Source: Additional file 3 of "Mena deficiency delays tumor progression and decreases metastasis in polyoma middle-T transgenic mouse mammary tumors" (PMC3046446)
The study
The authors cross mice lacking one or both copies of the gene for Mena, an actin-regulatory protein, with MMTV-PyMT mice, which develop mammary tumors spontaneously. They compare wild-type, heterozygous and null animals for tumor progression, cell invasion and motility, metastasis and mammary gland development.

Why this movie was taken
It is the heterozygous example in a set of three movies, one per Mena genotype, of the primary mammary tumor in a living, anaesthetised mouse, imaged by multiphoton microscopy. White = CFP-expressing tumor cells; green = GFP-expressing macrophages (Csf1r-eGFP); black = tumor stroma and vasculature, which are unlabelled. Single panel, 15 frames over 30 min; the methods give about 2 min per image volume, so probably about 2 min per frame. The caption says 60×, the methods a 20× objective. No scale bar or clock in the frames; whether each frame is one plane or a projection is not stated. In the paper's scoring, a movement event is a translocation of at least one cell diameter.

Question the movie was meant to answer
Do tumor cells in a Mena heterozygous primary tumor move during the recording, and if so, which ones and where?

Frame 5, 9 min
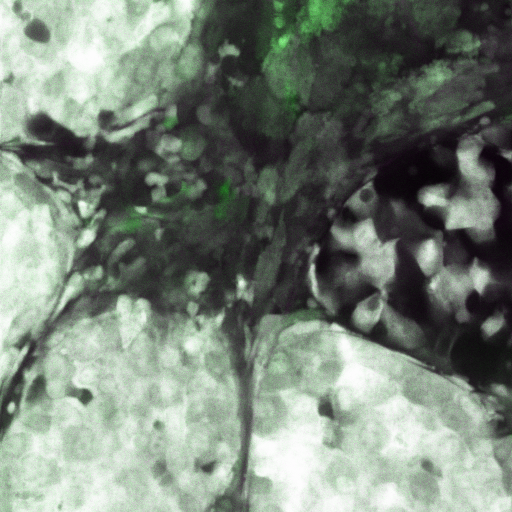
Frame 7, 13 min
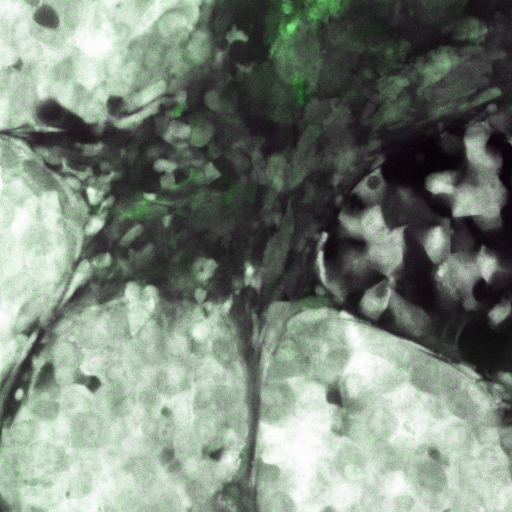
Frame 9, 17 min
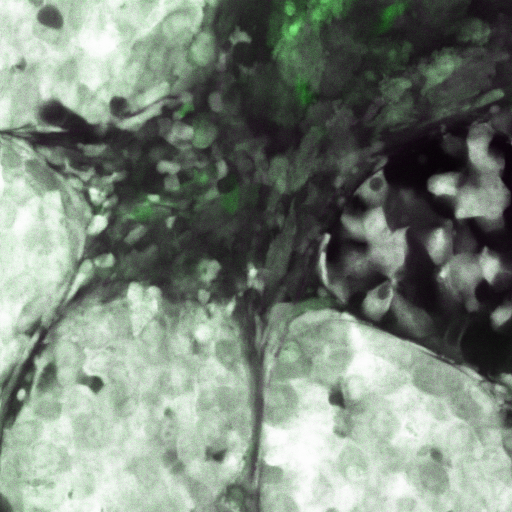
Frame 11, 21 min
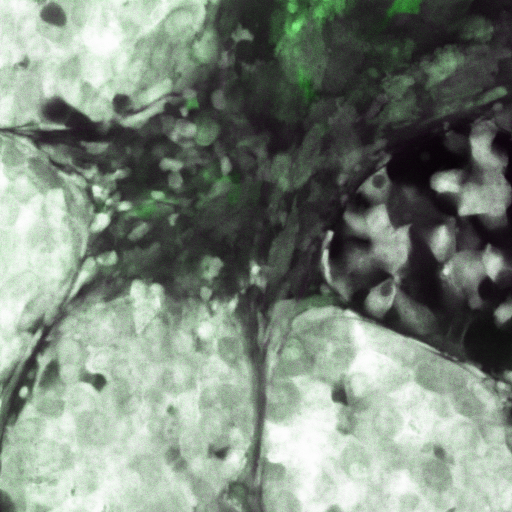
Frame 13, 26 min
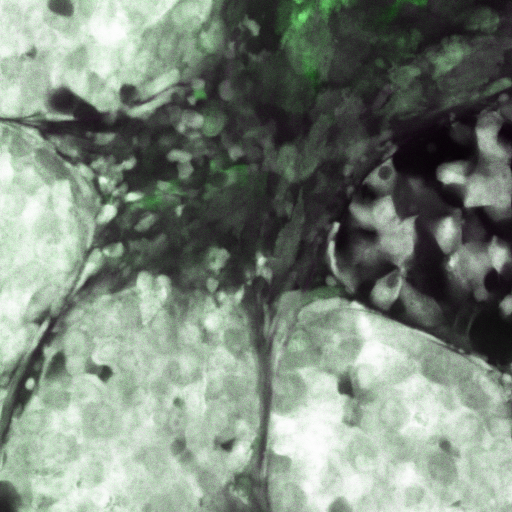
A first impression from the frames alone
A transient unlabelled space opens where a macrophage was and is then filled by a CFP-positive body edged with GFP signal. Seen: the dark gap already separates the small CFP-positive cell from the macrophage. It reaches into the macrophage's place by about 11-13 min, narrows from about 15 min and is a slit by 24 min, occupied by a CFP-positive body with a GFP band along it. Inference: a macrophage may vacate a pocket of loose matrix that a tumor cell then enters, so macrophage movement would supply space and not only soluble signals. An unlabelled cell passing through, or a change in depth, could give the same sequence.

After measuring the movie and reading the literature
Tumor cell enters a gap already there
In one place in one living mouse breast tumor, tumor-cell signal advances into a small dark pocket beside a macrophage, but the pocket was there from the first frame and the signal first fills the part where no macrophage signal had been.

The first reader saw a dark gap open where a macrophage had been and a tumor cell then fill it, and suggested that macrophages hand space to tumor cells. The tests that would settle this, a z-stack and labels for matrix, plasma and leukocytes, are not available here. What follows is one pocket in one movie.

After drift correction, tumor-cell signal does advance into the pocket. It enters from the left at frame 5, shows as two bodies either side of a rounded dark remnant from frame 9, and leaves about a third to a half of the dark area.

The pocket does not open. In the CFP channel it is full size in frame 1 and never grows, at three thresholds. The macrophage's arm lay inside its right edge, so when the green faded the existing pocket looked larger.

Order and place also go against the idea. CFP enters while the arm is bright. By frame 11 it covers 391 of 727 pixels that never held macrophage signal and 2 of 390 that did. Four registrations and a range of thresholds give the same contrast. One result goes the other way: from frame 12 the macrophage-held part gains dim CFP, reaching 21 to 46% by the last frame depending on threshold, mixed with GFP. So a later, partial entry into vacated space is not excluded, but it is not what began the filling.

Depth remains a concern. The macrophage dims, recovers and dims again near the large field shifts, while another GFP patch stays steady. Yet tissue directly around the pocket keeps a correlation of 0.93 to 1.00 across the key frames while the pocket falls to 0.28 to 0.44. A general focus change does not explain that; a thin structure moving in depth might.

What the pocket holds is unknown. The macrophage's own arm is as dark in CFP as the pocket, so darkness cannot separate fluid from an unlabelled cell. The rounded remnant would suit an unlabelled cell.

No repeat was found in 0 of 2 other movies, but the test was too insensitive to count as a negative. The passages read in the source paper do not discuss the event, and Figure 3C shows the site without outlining it. Macrophage-assisted co-invasion is known in culture. What remains is an ordinary motile event in a gap that already existed, with cause untested; a labelled z-stack would decide it.

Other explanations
1. An unlabelled cell fills the pocket and is displaced or wrapped; about 25%, partly compatible with the best explanation. For: rounded dark remnant with CFP divided round it in f9-11; its centroid moves from x 207 to 217. The macrophage arm is as dark in CFP (38) as the pocket core (about 40), so dark does not mean empty. Against: no membrane seen; a fixed pocket shrinking from the left shifts its centroid the same way.
2. Depth change alone; about 12%. For: macrophage dims, recovers and dims again near the field shifts; distant patches share a slow change in appearance. Against: adjacent tissue correlates at 0.93-1.00 while the pocket falls to 0.28-0.44. A thin structure could still change without its neighbours changing.
3. The macrophage vacates and the tumor cell takes that spot; about 8%. For: late dim CFP in 21-46% of macrophage-held pixels, starting at f12-14, after the arm faded. Against: CFP entry began before the fading; about half of the never-GFP part filled while at most 3% of the macrophage-held part had; much of that part became GFP-positive again. A weaker version, that withdrawal eased the later advance, is untested.
4. GFP band is CFP bleed-through; unlikely: it survives subtraction of a fitted CFP contribution.
5. The first macrophage re-enters the pocket; open for the GFP band only.

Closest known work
Nearest opened: PMC3046446 (source paper, passages): same movie, tumor cell motility with macrophages present, and cites macrophage-dependent streaming. Differs: no analysis of the pocket.
PMC10494930 (opened, passages): macrophages promote co-invasion of cancer cells from spheroids in collagen, depending on KIF16B recycling of the protease MT1-MMP. Same: macrophages help invasion physically. Differs: in vitro, protease based, no vacated pocket in the passages read.
PMC8341626 (opened, passages): unlabelled cells are invisible in intravital imaging unless the fluid is labelled. Same: warns that dark need not be empty. Differs: bone marrow and lymph node.
PMC6176993 (opened, passages): breast cancer spheroids invade along stromal structures in vivo. Same: existing tissue structure guides invasion. Differs: implanted spheroids, no macrophage pocket in the passages read.
From memory only, not found in the searches: tumor cells following macrophage tunnels in gels (Guiet and colleagues, 2011); tumor cell-macrophage pairing in PyMT tumors (Wyckoff and colleagues).
Left as new: only the local sequence in this one pocket.

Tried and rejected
Whole-field brightness loss as the cause of macrophage fading: rejected, another GFP patch is steady. Correlation of GFP change with drift step: modest (body -0.24, arm -0.65, control patch -0.33), so the link to depth is suggestive only. Saturation and repeated frames: none. Darkness as a test for fluid against an unlabelled cell: failed. Vacated-pixel test in other movies: too insensitive to carry weight. An overly strong claim that the vacated part was not filled by CFP at all: rejected, since it gains dim CFP late.

